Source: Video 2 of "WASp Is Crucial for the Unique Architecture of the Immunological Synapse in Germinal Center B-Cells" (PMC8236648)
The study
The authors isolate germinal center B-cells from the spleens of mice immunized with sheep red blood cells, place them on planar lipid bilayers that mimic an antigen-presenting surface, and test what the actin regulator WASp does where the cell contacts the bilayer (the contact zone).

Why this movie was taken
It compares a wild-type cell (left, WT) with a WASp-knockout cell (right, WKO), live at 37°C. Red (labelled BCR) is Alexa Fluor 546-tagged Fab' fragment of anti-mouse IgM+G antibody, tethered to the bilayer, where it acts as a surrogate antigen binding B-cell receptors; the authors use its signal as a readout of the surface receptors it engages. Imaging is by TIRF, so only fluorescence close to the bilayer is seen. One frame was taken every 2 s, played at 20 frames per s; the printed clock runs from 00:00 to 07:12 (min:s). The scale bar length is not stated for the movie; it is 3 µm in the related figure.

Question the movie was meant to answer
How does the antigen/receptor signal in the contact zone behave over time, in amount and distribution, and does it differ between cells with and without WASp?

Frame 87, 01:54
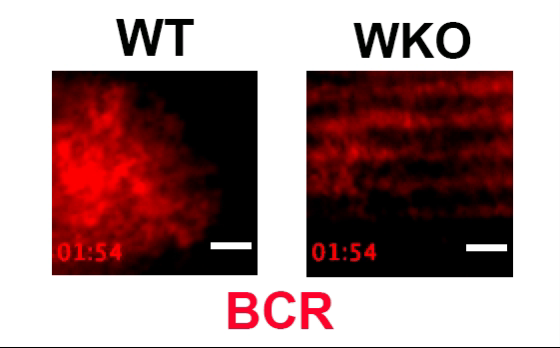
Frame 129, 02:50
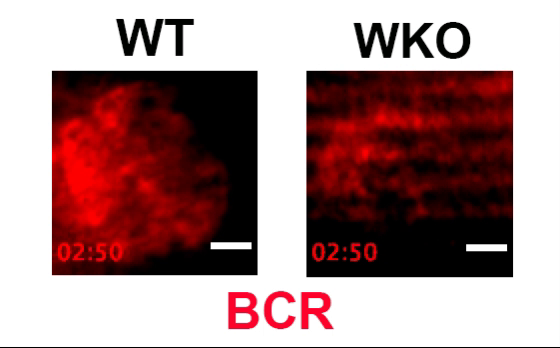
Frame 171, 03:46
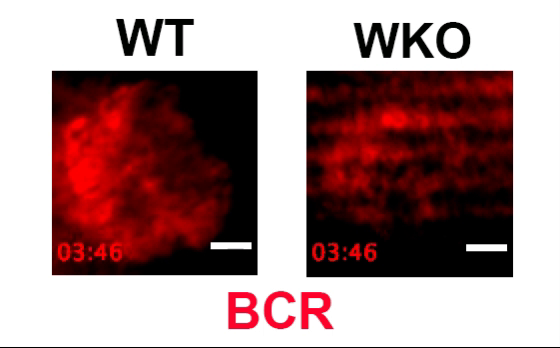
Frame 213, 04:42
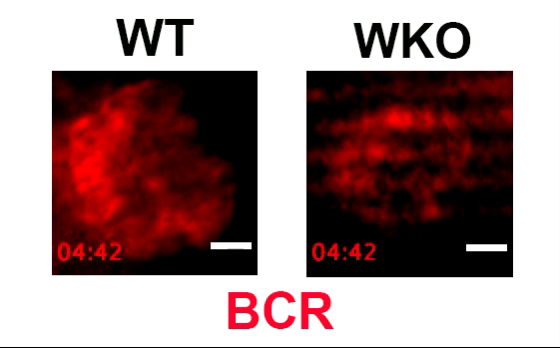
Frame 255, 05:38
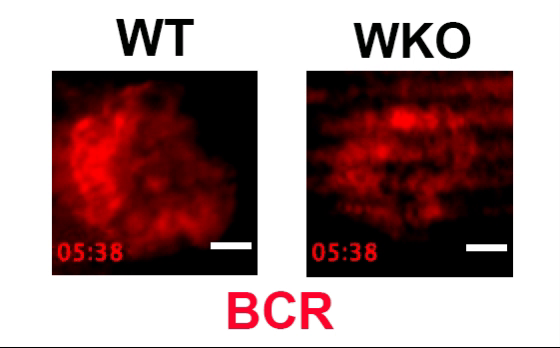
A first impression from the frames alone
A dense early antigen core opens into an off-center band plus a marginal arc, with a depleted interior. Frames: the near-solid core at 01:10 becomes an elongated band by 02:40-02:50. An arc along the lower margin becomes relatively stronger from about 03:40, and the interior between band and arc keeps dimming to 07:12. Bleaching alone should dim all sites by the same fraction, so the changing shares suggest selective loss, lifting or redistribution. Established: naive B-cells usually centralize antigen, whereas germinal center B-cells hold more peripheral clusters. Notes: companion movies of what appears to be the same cell show actin concentrating in the middle, largely beside the band. Inference: central actin may exclude receptors or lift the membrane, or antigen may be extracted there.

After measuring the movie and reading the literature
Antigen fades where actin gathers under B-cell
In the one wild-type germinal center B-cell filmed, the bright off-center antigen band follows the uneven lighting, but antigen signal fades over about four minutes beneath the central patch of actin while the ring around it holds steady; the cause is untested.

The count first: one wild-type cell carries this claim, the single knockout cell does not show the same absolute loss, and no other movie shows antigen. The mechanism is untested.

The first reader saw an off-center antigen band, a lower arc and a depleted interior. They have different causes. The band is mostly lighting. Before the cell lands, the bilayer is already bright on the left and black on the right. Divided by that field, the band sits at 0.82-1.06 of the cell average, whichever black offset is assumed. The cell also slides about 11 pixels away from the bright side, which should dim its interior to about 0.8. The broad interior indeed shows no net loss once this is corrected (0.99).

A narrower loss survives. From 02:50 to 06:34 antigen in the actin core falls to 0.64 raw and 0.82 corrected, while the arc reaches 1.34. Within 20 pixels of the core centre the corrected change is about 0.7; the ring is unchanged raw and about 1.2 corrected. Loss matches late actin (r = -0.62), and the real core lost more than all 66 displaced copies, though narrowly after correction.

Bleaching of the oldest contacts is the best ordinary rival. Yet among pixels contacted at the same time, those under high late actin dimmed in five of five bins, while low-actin pixels did not in four of five. Lifting is less likely: core interference signal does not brighten, and actin holds until 04:42 while antigen drops by a third. However, the core is lighter than the ring throughout, lighter places lost somewhat more, and actin later falls too, so partial lifting remains possible. Bleed-through would give the wrong sign. Displacement from, or uptake at, the actin core is my inference; the movie cannot separate them.

Other evidence against: the video is 8-bit and clipped, the flat field is approximate, and the paper's tracked clusters stay level after two minutes. The knockout also gains least at its centre, so WASp dependence is not shown.

The paper reports central actin foci and central signaling, and antigen only as mean intensity and cluster brightness. Two of its images hint at a dimmer antigen centre. Figure 2 and six supplementary images were not opened. The nearest paper opened describes extraction at actin foci and cites outward antigen transport in germinal center B-cells. What is left as new is the confinement of loss to one central actin core. Flat-fielded radial antigen, actin and phospho-receptor in many cells, with an internalization readout, would decide it.

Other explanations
1. Uneven TIRF light plus drift. Explains the band (about 0.9 likely), the broad interior box (corrected 0.99) and part of the core dimming (predicted 0.83 of observed 0.64), but not the core-centred pattern.
2. Bleaching of the oldest, immobile clusters with fresh antigen reaching the ring. For: WT left-edge bilayer falls 83 to 11 (drift, depletion and clipping contribute); whole cell raw 0.86. Against: onset-matched low-actin pixels do not fall in 4 of 5 bins; the cluster curve in Fig 3H is nearly level. About 0.15 as sole cause.
3. Membrane lifting. For: the core is lighter in IRM than the ring throughout (about 66 vs 52); late IRM vs fold-change r = -0.23; regression over x>70 gives -0.10 log2 per 10 IRM grey levels (actin: -0.34 per 50); after 04:42 core actin falls alongside red. Against: core IRM does not brighten (66 to 64; core ROI -10, darker); IRM change vs fold-change r about -0.02; actin in the same evanescent field holds to 04:42 while red falls by 31%. About 0.2; lifting between foci is not excluded.
4. Green-to-red bleed-through. Would make red follow actin; in the ring, actin halves (191 to 85) while raw red is unchanged. Under 0.05.
5. WASp-dependent effect. Not shown: the WKO lacks absolute central loss but also gains least at its centre, and fringes, clipping and about 18 px drift prevent a decision (1 cell).

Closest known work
Nearest opened: PMC6917489 (passages). Arp2/3 actin foci mediate antigen extraction, mainly in naive/memory B-cells; actin did not overtly colocalise with antigen. It also states, citing Nowosad 2016 and Kwak 2018, that germinal center B-cells extract antigen at peripheral pods and carry it outward by actin flow. Same: actin-linked loss, outward direction. Left as new: progressive depletion confined to one central actin core, in 1 cell on a bilayer.
PMC10715734 (opened, passages): contracting splenic B-cells form an inner actin-foci ring around an actin-poor centre; different geometry and cell type.
PMC6591008 (abstract only): Arp2/3-dependent movement of receptor microclusters to the centre, the opposite direction.
PMC12107191 (abstract only): antigen mobility governs force location and extraction.
PMC8236648 (source, opened): central actin foci and signaling, no antigen redistribution.
Nowosad 2016 and Kwak 2018 were not opened; my searches did not return them.

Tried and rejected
The band as biology: rejected by flat-field correction at five black offsets. Broad interior depletion: vanishes after correction (0.99); only the actin core keeps a loss. Lifting as main cause: IRM change uncorrelated, though absolute IRM level has a weak link. Age bleaching: onset-matched comparison keeps the actin association. Frame artefacts: only regular repeats, every third frame, as expected from rate conversion. Misregistration: IRM and actin align within 2 px and drift agrees in three channels; the red-vs-actin mask offset search was dominated by illumination and is uninformative. A check ended in an error after printing the numbers used; a check failed and was rerun as a check.

